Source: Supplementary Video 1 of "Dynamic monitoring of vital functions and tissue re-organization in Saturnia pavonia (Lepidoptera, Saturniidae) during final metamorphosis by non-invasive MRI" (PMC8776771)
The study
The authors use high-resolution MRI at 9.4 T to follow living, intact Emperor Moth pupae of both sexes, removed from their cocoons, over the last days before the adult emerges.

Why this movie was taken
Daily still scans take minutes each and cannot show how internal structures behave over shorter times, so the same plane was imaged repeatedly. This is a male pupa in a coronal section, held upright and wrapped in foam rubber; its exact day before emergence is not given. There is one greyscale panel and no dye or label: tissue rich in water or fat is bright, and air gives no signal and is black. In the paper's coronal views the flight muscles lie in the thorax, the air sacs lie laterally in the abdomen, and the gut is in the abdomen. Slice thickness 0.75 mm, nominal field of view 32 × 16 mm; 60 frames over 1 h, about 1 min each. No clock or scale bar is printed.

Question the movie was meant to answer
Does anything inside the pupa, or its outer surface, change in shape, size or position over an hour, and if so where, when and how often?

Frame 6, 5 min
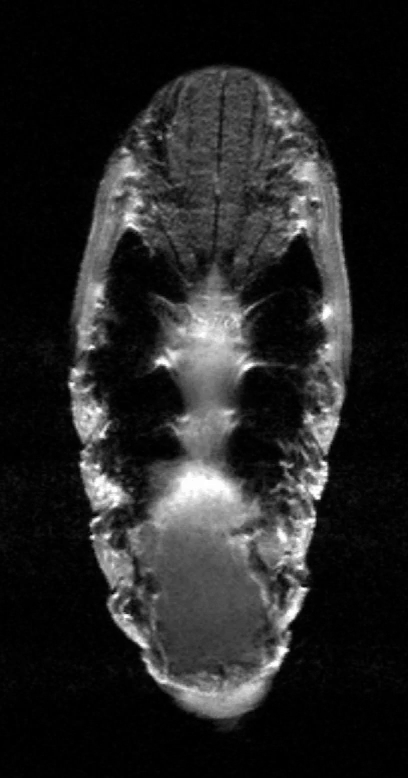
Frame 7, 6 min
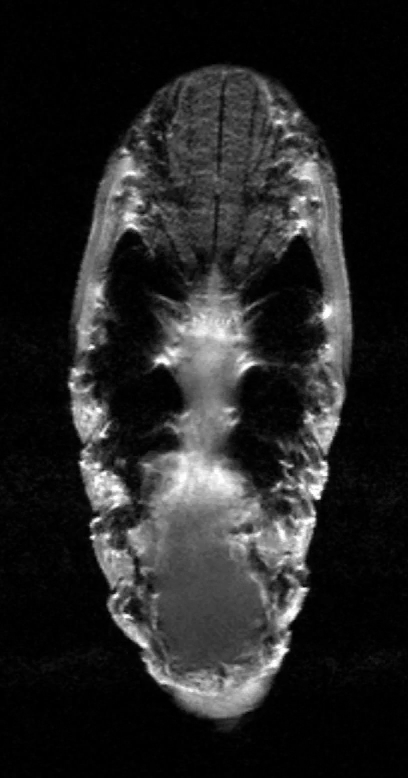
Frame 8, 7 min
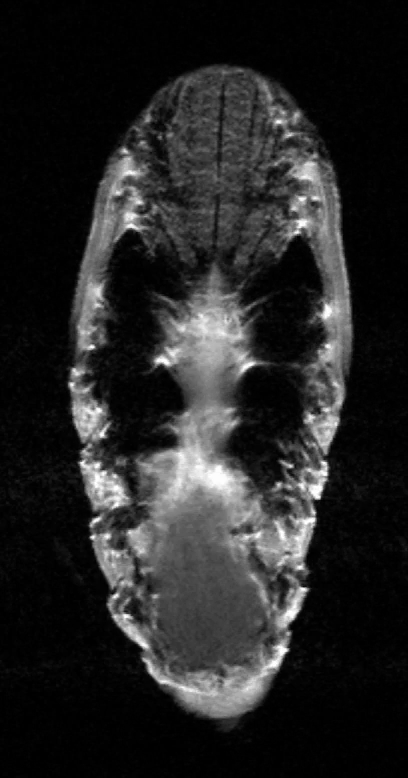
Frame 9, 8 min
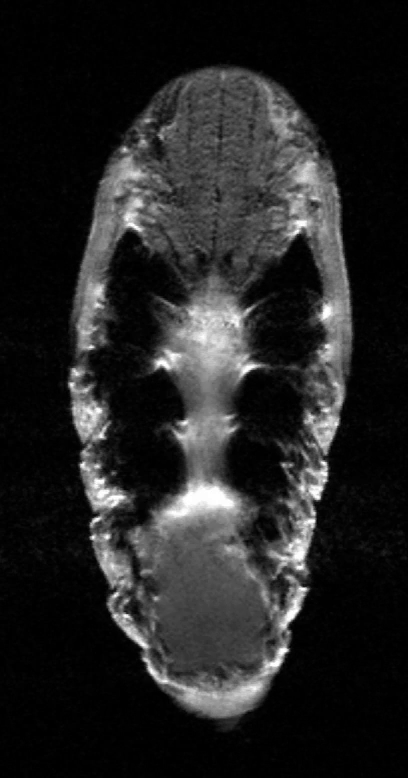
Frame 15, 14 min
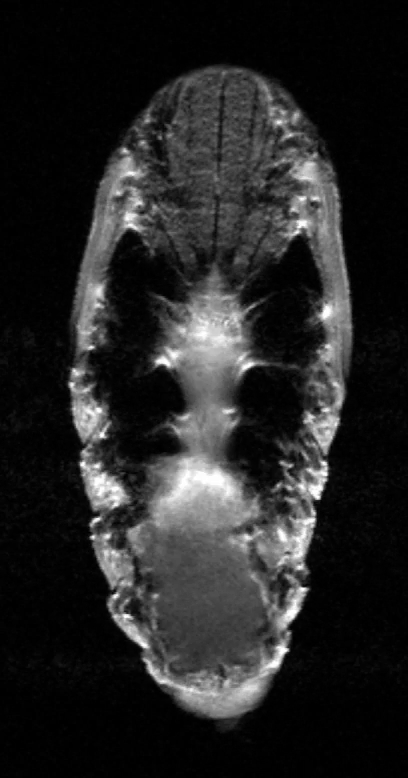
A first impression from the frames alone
Flight-muscle clefts open whenever the hind abdominal air sacs collapse, and close when they refill. Seen: in all five full bouts the dark clefts, especially at the midline, sharpen as tissue enters the hind air sacs and the bright layer behind the hind sac thickens. Both ends reset within about a scan. Known: in adult moths and butterflies, heartbeat reversal moves haemolymph between thorax and abdomen and inflates air sacs of one region while compressing those of the other. Inference: the enclosed moth may already run this two-compartment exchange, drawing gas between its flight muscles before it has ever flown. Gas could also pass directly from abdominal to thoracic tracheae; the movie cannot tell that from gas exchange through the spiracles.

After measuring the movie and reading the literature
Moth pupa: abdominal sacs close, thorax clefts open
In a living male emperor moth pupa, dark, gas-like spaces opened among the flight muscles in all five bouts in which the rear air sacs closed during one hour, without the outer wall moving; the source paper already reports this.

The causal part of this finding is untested: nothing here records gas volume, liquid flow or the heart in step with the bouts, and the gas balance I could check in the slice did not close. What follows is what is seen.

A moth pupa sits in a stiff case, so what shrinks inside must be matched by something else. In one male, over one hour, the hind air sacs filled with tissue in five bouts, starting 9 to 14 minutes apart. In 5 of 5, dark clefts deepened among the flight muscles, the dark fraction of the thorax doubled from 0.09 to 0.19, and the layer behind the hind sac brightened from 91 to 139. The body outline, wing sheaths and background stayed steady and the thorax shifted by only 0.25 pixel.

Three details narrow the first reader's wording. The darkening is not limited to clefts: muscle away from them falls by 13 percent, and my off-midline control window rose too. The two sides differ: the right hind sac starts before the thorax and recovers after it, and in the two weak events only that sac clearly moves. Reset takes one scan in three bouts, and two bouts have an intermediate scan.

The coupling recurs in one of two other males. In male 4 the thorax darkens as the visible sac fills (r = -0.94; wing control -0.20), although gut and rear tip also change and the compilation may repeat scans. Male 5 was inconclusive; the female showed no coupling, with no sacs in her plane. I claim nothing for females or the species.

The likeliest reading is internal pumping: abdominal contents lift forward, squeeze the hind sacs, and thoracic air tubes dilate. This is the source paper's own account, in its text, in arrows on Figure 4A and in a Video 5 label. Against a simple transfer of gas, hind dark area lost exceeds that gained in front. One slice cannot settle this, and tilt through the slice or liquid loss may contribute.

Heartbeat reversal is known in resting adult moths, but was not recorded here. The authors argue for independent control from differing rates, which leaves reversal untested. Hallock's MRI of Manduca pupae already showed air sacs compressing. What remains new is small: the diffuse thoracic darkening with tail brightening, and the right sac's lead and lag.

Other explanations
1) Muscle tilting or sliding through the 0.75 mm slice: needs 3D or adjacent slices, which cannot be run here. Against: 0.25 px in-plane shift, two-sided change, repeat in male 4. About 12% as main cause.
2) Liquid leaving the thorax without gas entering: fits the diffuse 13% muscle fall and tail brightening; the deeper clefts fit gas better. About 10% as whole explanation, likely as a part.
3) Motion, ghosting or gain: wing sheath and background steady in the main movie, bouts last several scans with sharp clefts. About 3%. In male 4 gut and rear tip also change with the sac, so gain is less well excluded there.
4) Air entering by thoracic spiracles against gas passing forward inside: not separable; the authors leave inhalation open.
5) Gut and abdominal muscle against heart reversal as driver: the paper favours muscle from a T2 map; the movie does not decide.

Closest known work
Nearest: PMC8776771 (source, opened): same observation, same movie. Left as new: only the diffuse muscle and shoulder darkening with tail-layer brightening, and the right sac leading and lagging.
PMC3061581 (Manduca pupa MRI, passages opened): pupal air-sac compression and refilling within seconds, likened to coelopulses; no thoracic dilation in the passages read.
PMC11418177 (hawkmoth ventilation, passages opened): heartbeat reversal in resting adult Lepidoptera and thorax-abdomen haemolymph exchange; adults, not pupae; the older Wasserthal papers it cites were not opened.
PMC5007674 and PMC6465363 (abstracts only): cricket air sacs as bellows; pressure compartments in a beetle.

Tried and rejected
Rejected as causes in the main movie: gain change, in-plane thorax shift, whole-body contraction. Failed or negative tests: gas area not conserved in the slice; off-midline cleft control also rose; male 5 inconclusive; female no coupling. First male 4 measure was contaminated by the on-screen arrow and line and gave r = -0.74; redone with the uncovered left sac. Circular-shift test in male 4 (0 of 36 shifts as strong) has limited weight if frames repeat. Earlier statement that weak bouts are simply size-graded was narrowed: only the right sac moves in them.

